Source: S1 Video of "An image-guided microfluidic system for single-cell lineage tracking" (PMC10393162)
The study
The authors build a two-layer PDMS chip with pneumatic valves to trap single non-adherent cells, let them divide, handle the sister cells individually and collect them for single-cell RNA sequencing. They use two chicken cell types: 6C2 (an erythroleukemia line carrying mCherry) and T2EC (primary erythrocytic progenitors).

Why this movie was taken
It documents cell handling on the chip after a division, between the growth chambers and the separation area, a zone with two control valves. A long serpentine channel connects the two. Flow is driven by about 10 mbar of pressure from the medium inlet. The text cites the movie where it describes T2EC cells, whose sisters are first detached from each other with the enzyme Accutase; the caption does not name the cell type, so this is likely but not certain. The view is a single panel that appears to be brightfield, with no colour marker; the field of view changes during the movie. The setup uses a 10X objective. No clock or scale bar is visible in the frames supplied, and the frame interval is not stated.

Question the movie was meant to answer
How do sister cells behave in the channels and at the valves when flow is applied?

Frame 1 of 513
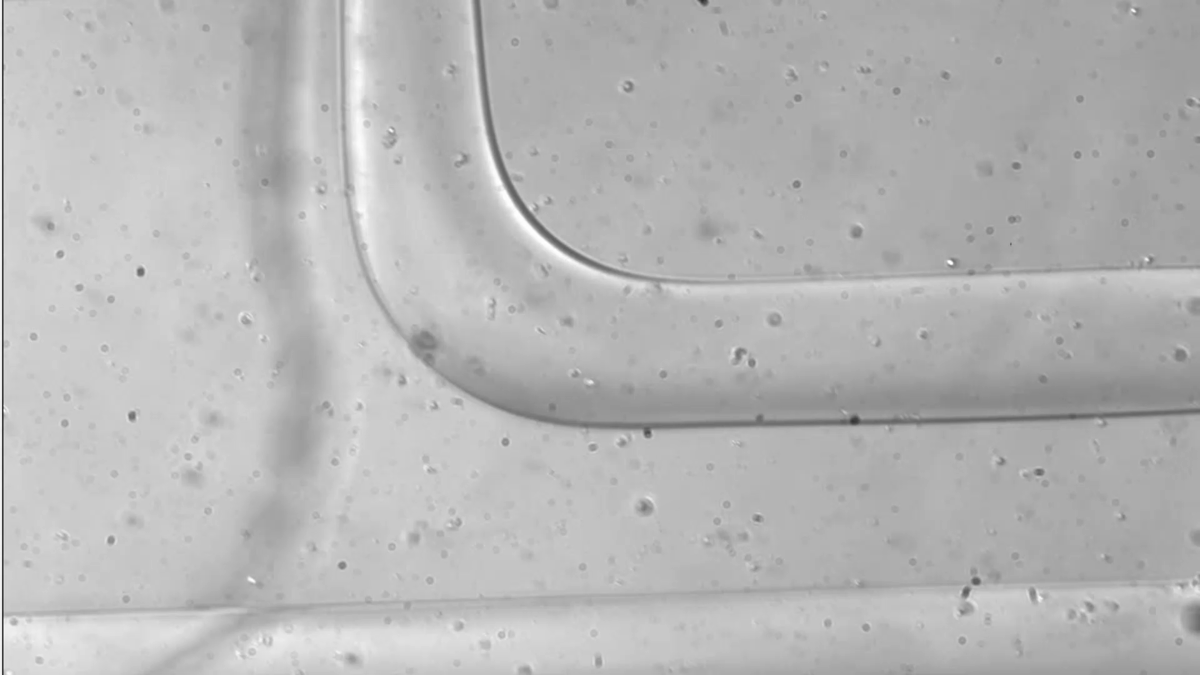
The system is one or both of a pair of sister blood progenitors, probably T2EC, ready to be carried through a channel after a division on the chip. These chicken erythrocytic progenitors grow in suspension, so they have no substrate adhesions to hold them in place and should go wherever the medium takes them. They do hold on to each other: T2EC tend to stick together long after mitosis is over (PMC10929117), which is why Accutase, a protease mixture, is used to cut such contacts. In a channel this narrow, flow is laminar and slowest at the walls, so sisters on different streamlines should drift apart, and valves can then send each one its own way. The experiment asks whether gentle pressure moves and spaces the sisters without losing track of which is which.

At the start, the best candidate for a free cell is a compact body with a dark crescent and a bright rim, out in the middle of the straight lane that leads into the bend. Small specks overlap it, so one frame cannot tell a single cell from a joined pair. The darker body against the outer wall of the bend, with a smaller one beside it, looks clumped and touches the wall, which suits stuck material better. Similar small specks lie both inside the channel and across the surrounding PDMS, so most are not cells. A single frame cannot show whether flow has begun.

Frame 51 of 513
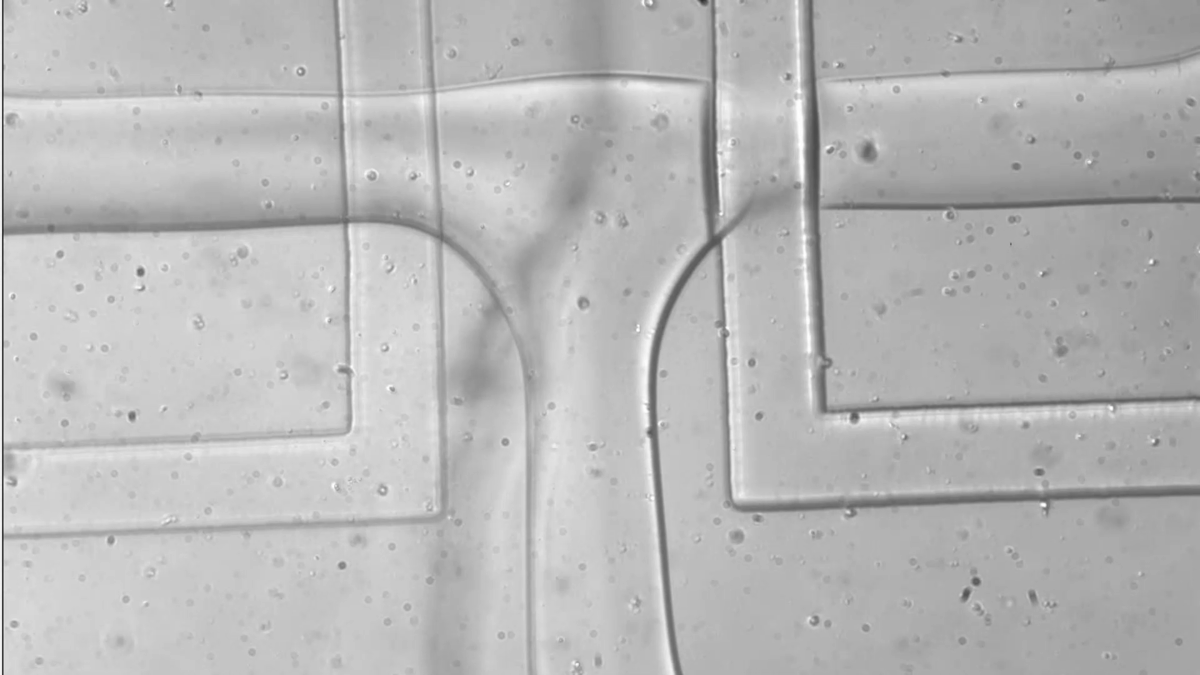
The flowing medium carries one rounded progenitor from the straight lane, around the bend and up the stem to just below the two-valve fork. It is on the move from the first frames, and it stays in sight the whole way: mid-lane at frame 1, in the bend by about frame 10, entering the stem around frame 25 and just below the fork by frame 51. Measured against the chip, it slows to a little over half its lane speed in the wide bend, then runs about two and a half times faster up the narrow stem by frames 39–47. A non-adherent cell dragged by laminar flow should do this, since the same volume of medium must hurry where the channel narrows. It travels alone, so if it is a sister, the pair has already come apart.

The granular body on the bend wall and its neighbour keep their place against that wall as the cell passes, so they are stuck material or attached cells rather than the travelling sister.

At the fork, the channel walls continue beneath the left valve but are interrupted beneath the right one, suggesting that the right valve is pressed shut and the left path is open. A larger dark body lies in the blocked right arm; it could be a cell or debris, and this view cannot tell.

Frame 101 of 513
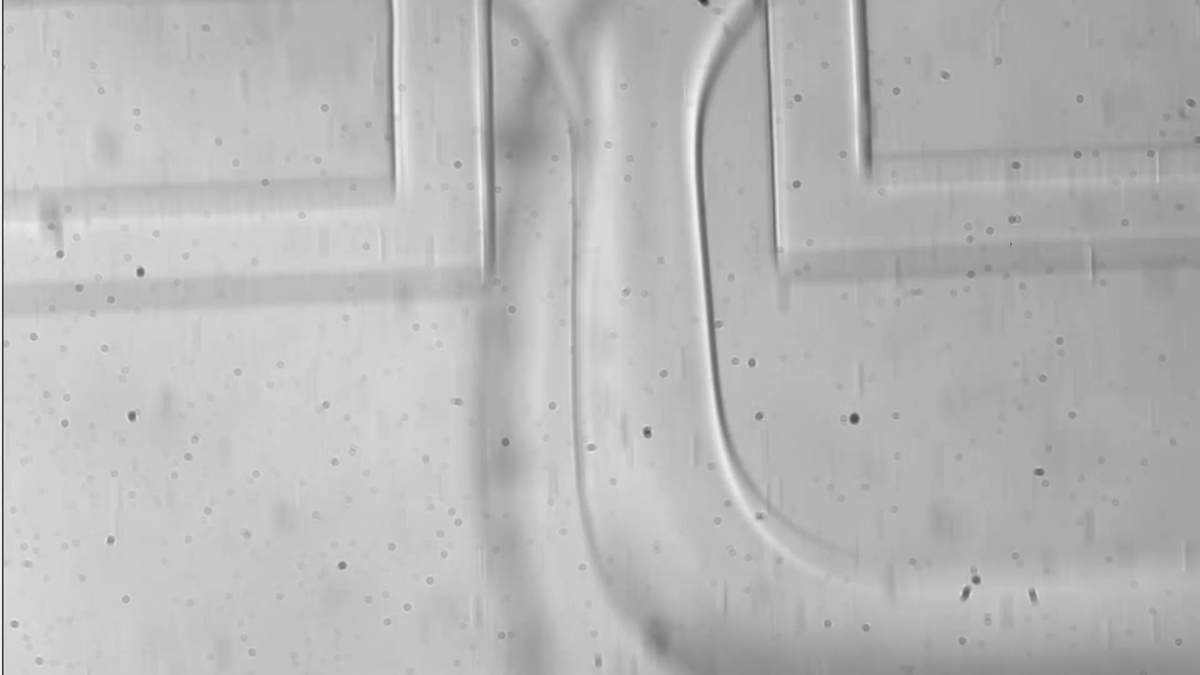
The medium steers the free progenitor into the left arm and under the open left valve, and that valve then closes behind it. The cell drifts through the fork and curves left through frames 57–77, crosses the valve's near edge around frame 83, passes beneath the valve and is clear of it by about frame 89. In the fork it moves roughly five times more slowly than it did in the stem, then picks up again as it enters the arm. Widening alone would slow it less, so the cell is probably also feeling the slack medium where the stream turns beside the blocked arm. This is drag, not crawling.

At frame 93 the channel walls are interrupted under the left valve, as they already were under the right one. From that frame the cell stands still in the arm, about one channel width beyond the valve, through frame 98. Closing the last outlet therefore stops the medium, and the cell with it, almost at once. The dark body beyond the right valve stays put throughout, as expected in a blocked arm, but it could also be debris.

By frame 101 the view has returned to the stem and bend, probably to find the other sister, and no second moving cell is evident yet.

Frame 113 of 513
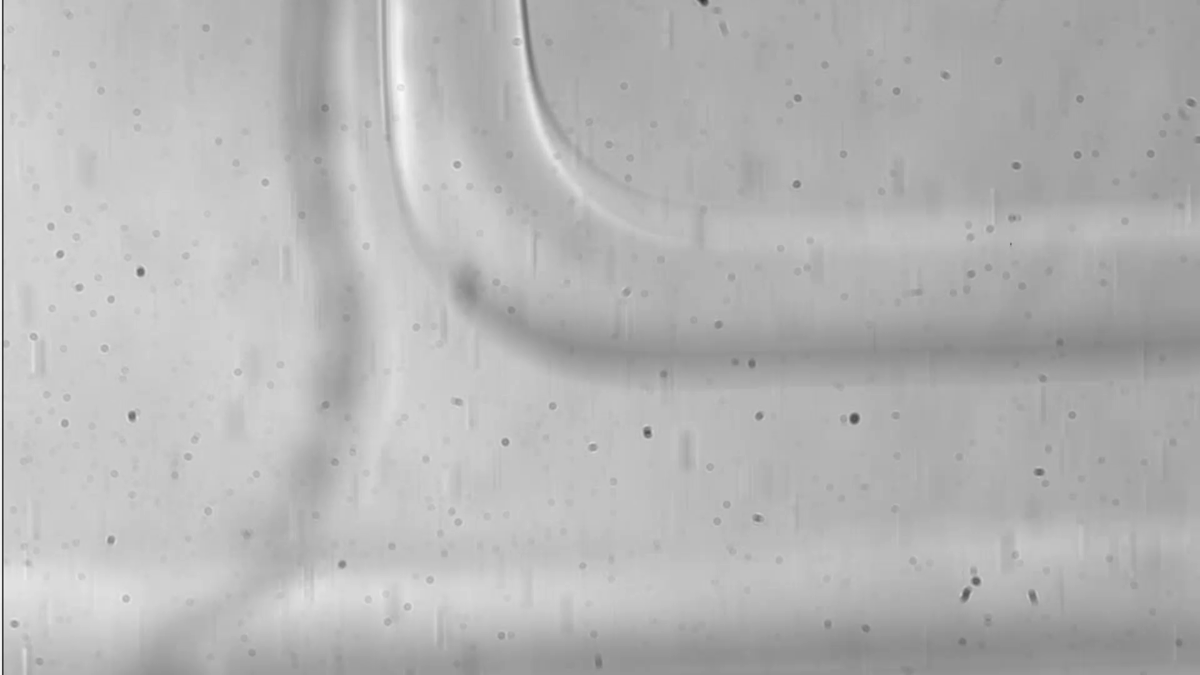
No free progenitor travels through the stem or bend in this interval. The edges of both control lines that are still in view look as sharp as when the valves were shut, so both outlets are probably closed, and medium with no outlet should nearly stop. A non-adherent cell would then hover or slowly settle rather than advance. The second sister is probably still upstream in the serpentine, held back by the lack of flow, but the frames have not shown it.

The dark body on the outer bend wall keeps its place against that wall from frame 101 through 113, strengthening the case for stuck material or an attached cell. By frame 113 the operator is moving the view back along the channel, bringing a lower lane into sight, probably to search for the sister; motion blur could hide a cell here. Many sharp specks stay fixed in the field while the channel slides past, so these are dirt in the optics, neither cells nor chip debris.

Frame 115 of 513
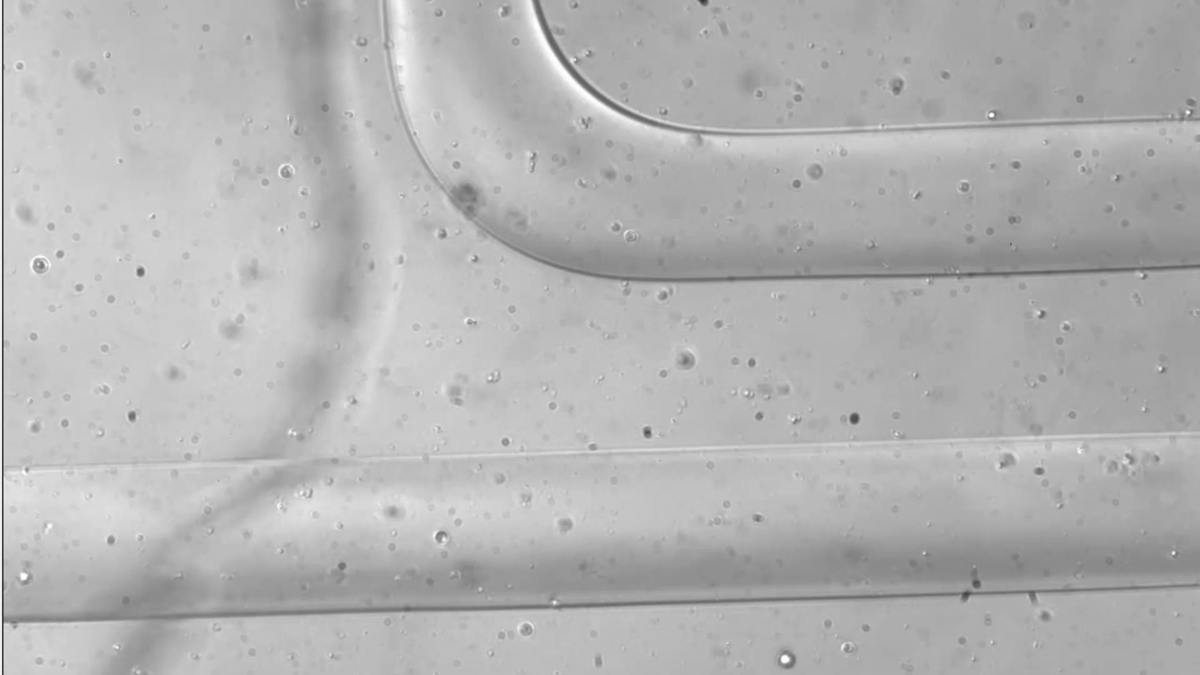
The second sister has probably come into view, and it is waiting: a smooth, round body with a bright rim and a dark crescent lies near the middle of the lower lane, upstream of the bend. It resembles the first travelling cell in size and outline, about a tenth of the channel's width across. Between frames 114 and 115, with the view still, it and everything else in both lanes keep their places relative to the walls. Two frames cannot exclude slow drift, but they fit medium held nearly still by closed valves, as suggested earlier. A suspended progenitor would then wait or settle, since it has no adhesions for crawling.

The dark body on the outer bend wall is now sharp enough to look clumped and granular, with a fainter patch beside it. That favours debris or a stuck, perhaps dying, cell over a smooth, healthy progenitor. Shape alone is still a weak test, because a similar ringed body lies in the PDMS between the lanes, where no cell could flow. Movement along the channel once flow returns would be a better one.

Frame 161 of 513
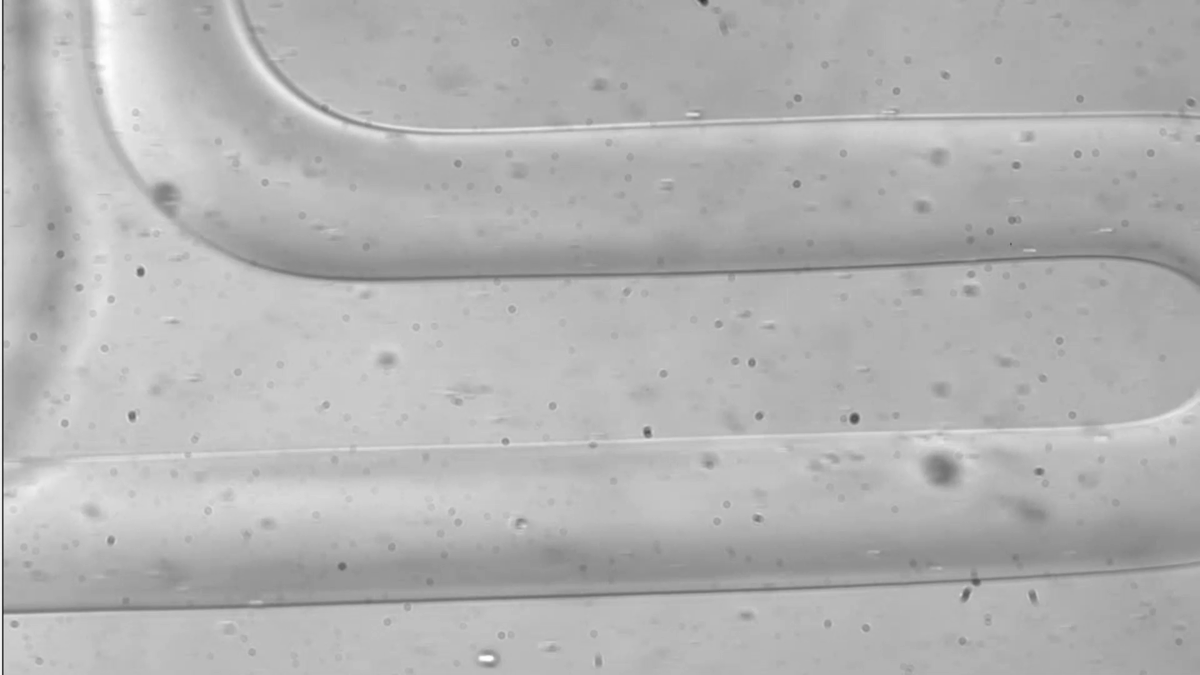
The medium starts to flow again and sets the waiting cell, probably the second sister, in motion along the lower lane. The smooth ringed body stays exactly in place through frame 134, then moves off between frames 134 and 135 and keeps going toward the U-turn, while the specks and bodies around it stay put. An outlet has therefore probably been reopened, although the valves are out of view. The cell leaves without a visible delay or dragging tail, so at least twenty frames at rest did not let it stick. Its first step is about twice as long as the next ones, perhaps because the lifting membrane drew medium forward or because the video's frames are unevenly timed. After that it covers a channel width in roughly a dozen frames.

The operator follows it along the channel, revealing the U-turn that joins the lanes. A large dark body with a fainter one nearby lies just upstream of that turn. It is more than twice the travelling cell's width and shifts only as the clump on the bend wall shifts, so it is stuck debris or an attached cell rather than the sister. By frame 161 the travelling cell is still two to three channel widths short of it.

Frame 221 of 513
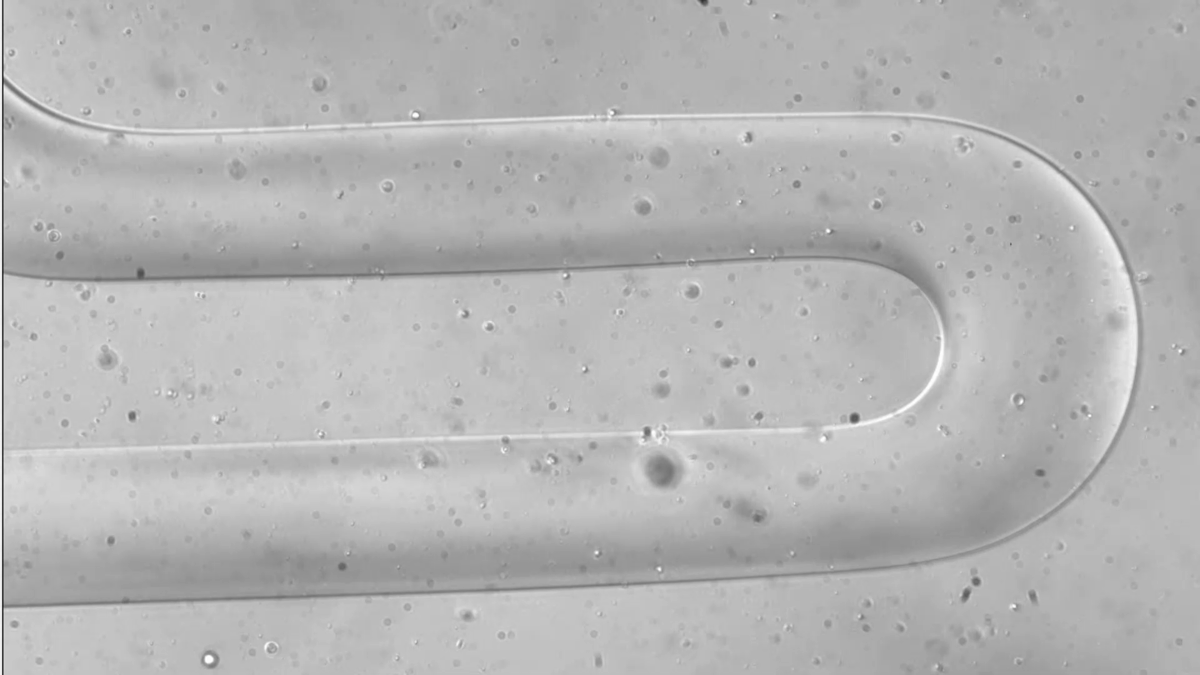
The medium keeps flowing and carries the single free cell, probably the second sister, into the U-turn. The small, ringed body advances along the lower lane toward the bend from frame 161 through 181, passes the large dark body around frames 190–194, and is rounding the turn toward the upper lane by frame 221. Measured against stationary material in the channel, it keeps a nearly constant pace along the straight, as expected for a non-adherent progenitor dragged by steady laminar flow. In the bend it slows to roughly half that pace, because the channel is wider there and the same volume of medium must move more slowly.

The dark body and its fainter neighbour stay put as this cell passes close by, so they are stuck debris or attached cells, and they do not catch it. Brightfield cannot confirm kinship.

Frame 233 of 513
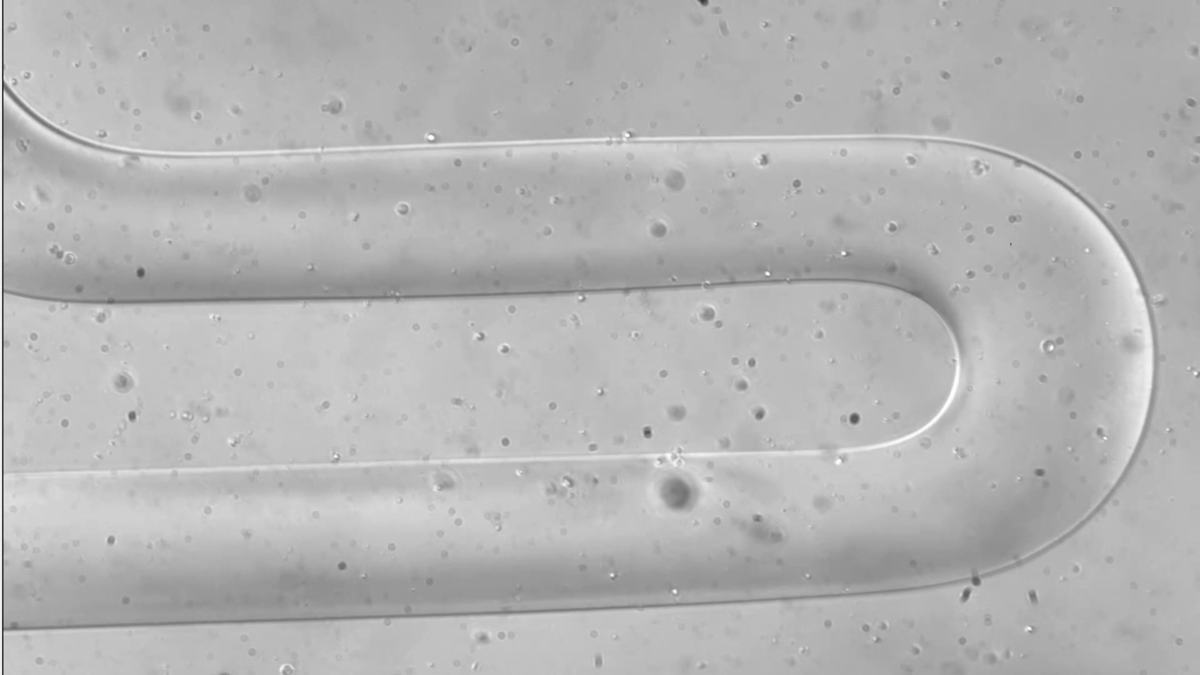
The medium carries the probable second sister around the U-turn, and by frame 233 the cell is near the apex, heading for the upper lane. After allowing for the small shift of the view, the ringed body has advanced along the bend by a bit less than half the channel's width, while the large dark body and the other channel-bound specks keep their places relative to the walls. This selective movement strengthens the case that it is a free, suspended cell and that flow continues.

The cell stays close to the middle of the channel as it turns. That is what slow laminar flow predicts: inertia is too weak to throw a cell this small toward the outer wall, so it follows its curved streamline. Staying off the walls probably also lowers its chance of sticking. No companion travels with it, so if this is a sister, it is already detached and well separated.

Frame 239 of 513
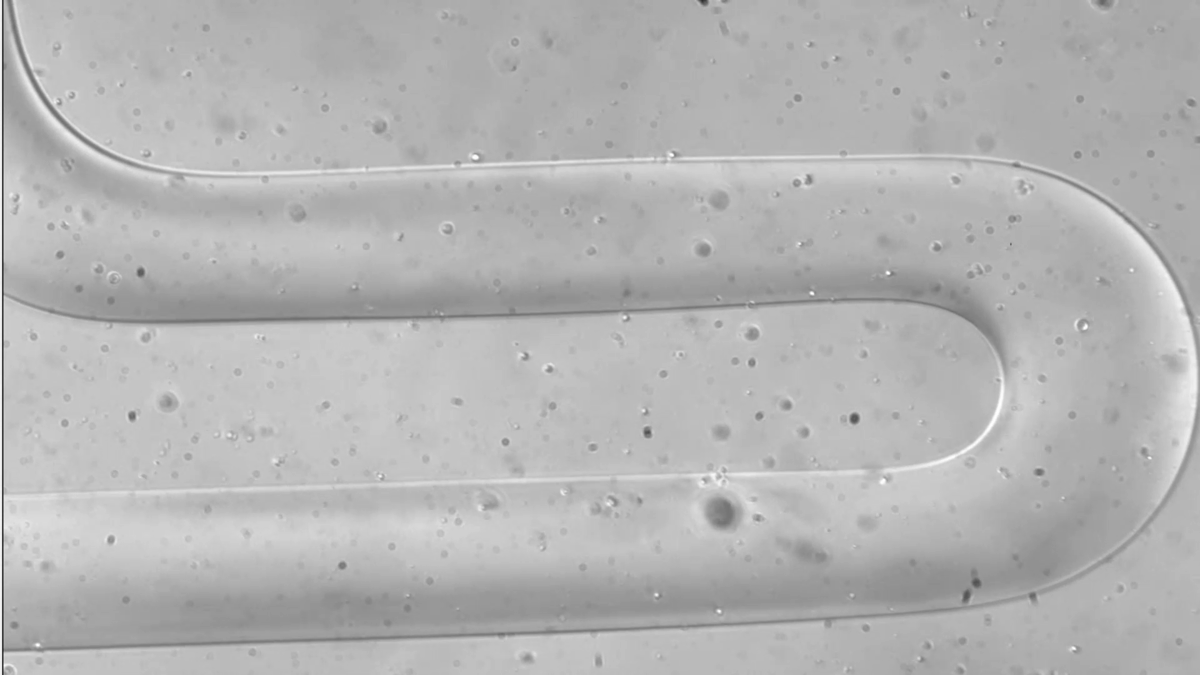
The medium keeps drawing the probable second sister through the U-turn, and by frame 239 the cell has passed the apex and is heading into the upper lane. The view is shifting, but measured against the channel walls and the stuck dark body, the ringed cell advances by roughly a quarter of the straight channel's width. That is close to its pace in the previous interval, so flow through the bend is steady, and an outlet downstream is presumably still open.

The cell stays almost the same distance from the inner wall as it turns, with no visible drift to either side. This supports the view that it is passively following one curved streamline. It shows no halt or jerk, as brief sticking to the wall or floor would cause. It remains single and smoothly rounded, which fits an intact suspended progenitor under gentle shear, although brightfield cannot establish viability.

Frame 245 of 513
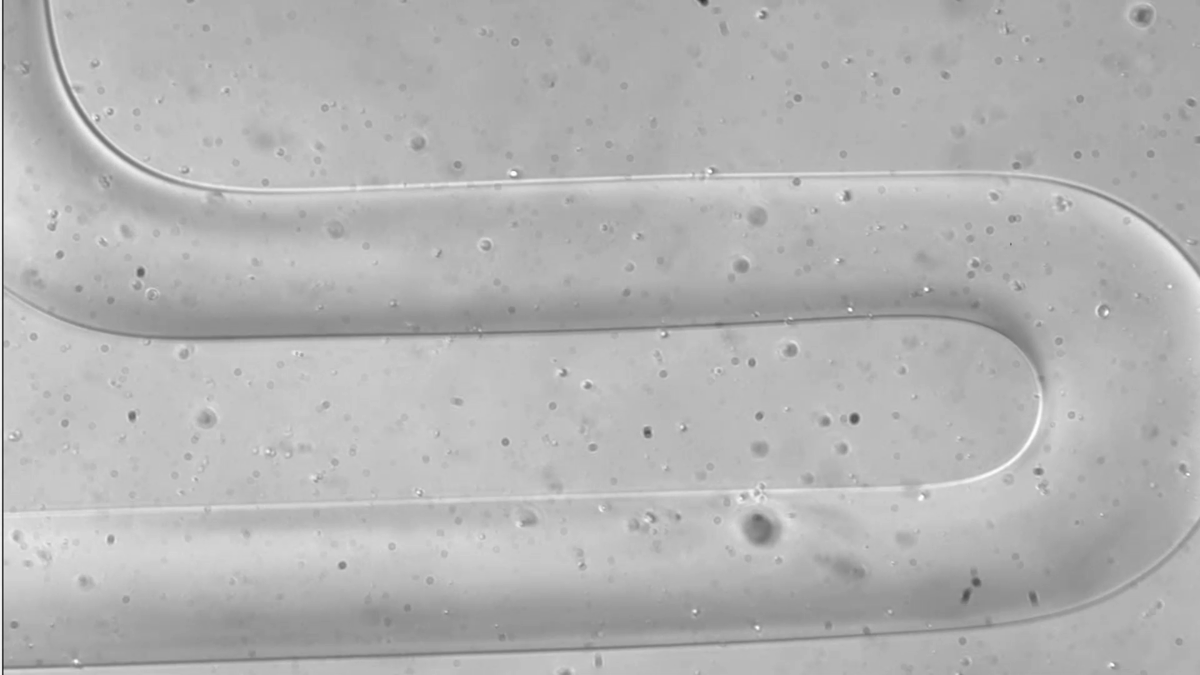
The medium continues to carry the probable second sister out of the U-turn toward the upper lane, and its motion shows no new behaviour. After subtracting the chip's drift, the ringed cell again advances by about a quarter of the straight channel's width, sweeping roughly 12 degrees around the bend. Its distance from the inner wall barely changes, so the steady flow inferred earlier still holds.

The cell's ringed outline also stays much the same, suggesting that it is not rising or sinking noticeably through the focal plane. It could be suspended at a steady height or gliding just above the floor; this view cannot separate the two. Either way, it shows no sign of adhesion, unlike the dark body, which keeps its place in the lower lane. The cell should speed up once it reaches the narrower straight lane, if the outlet stays open.

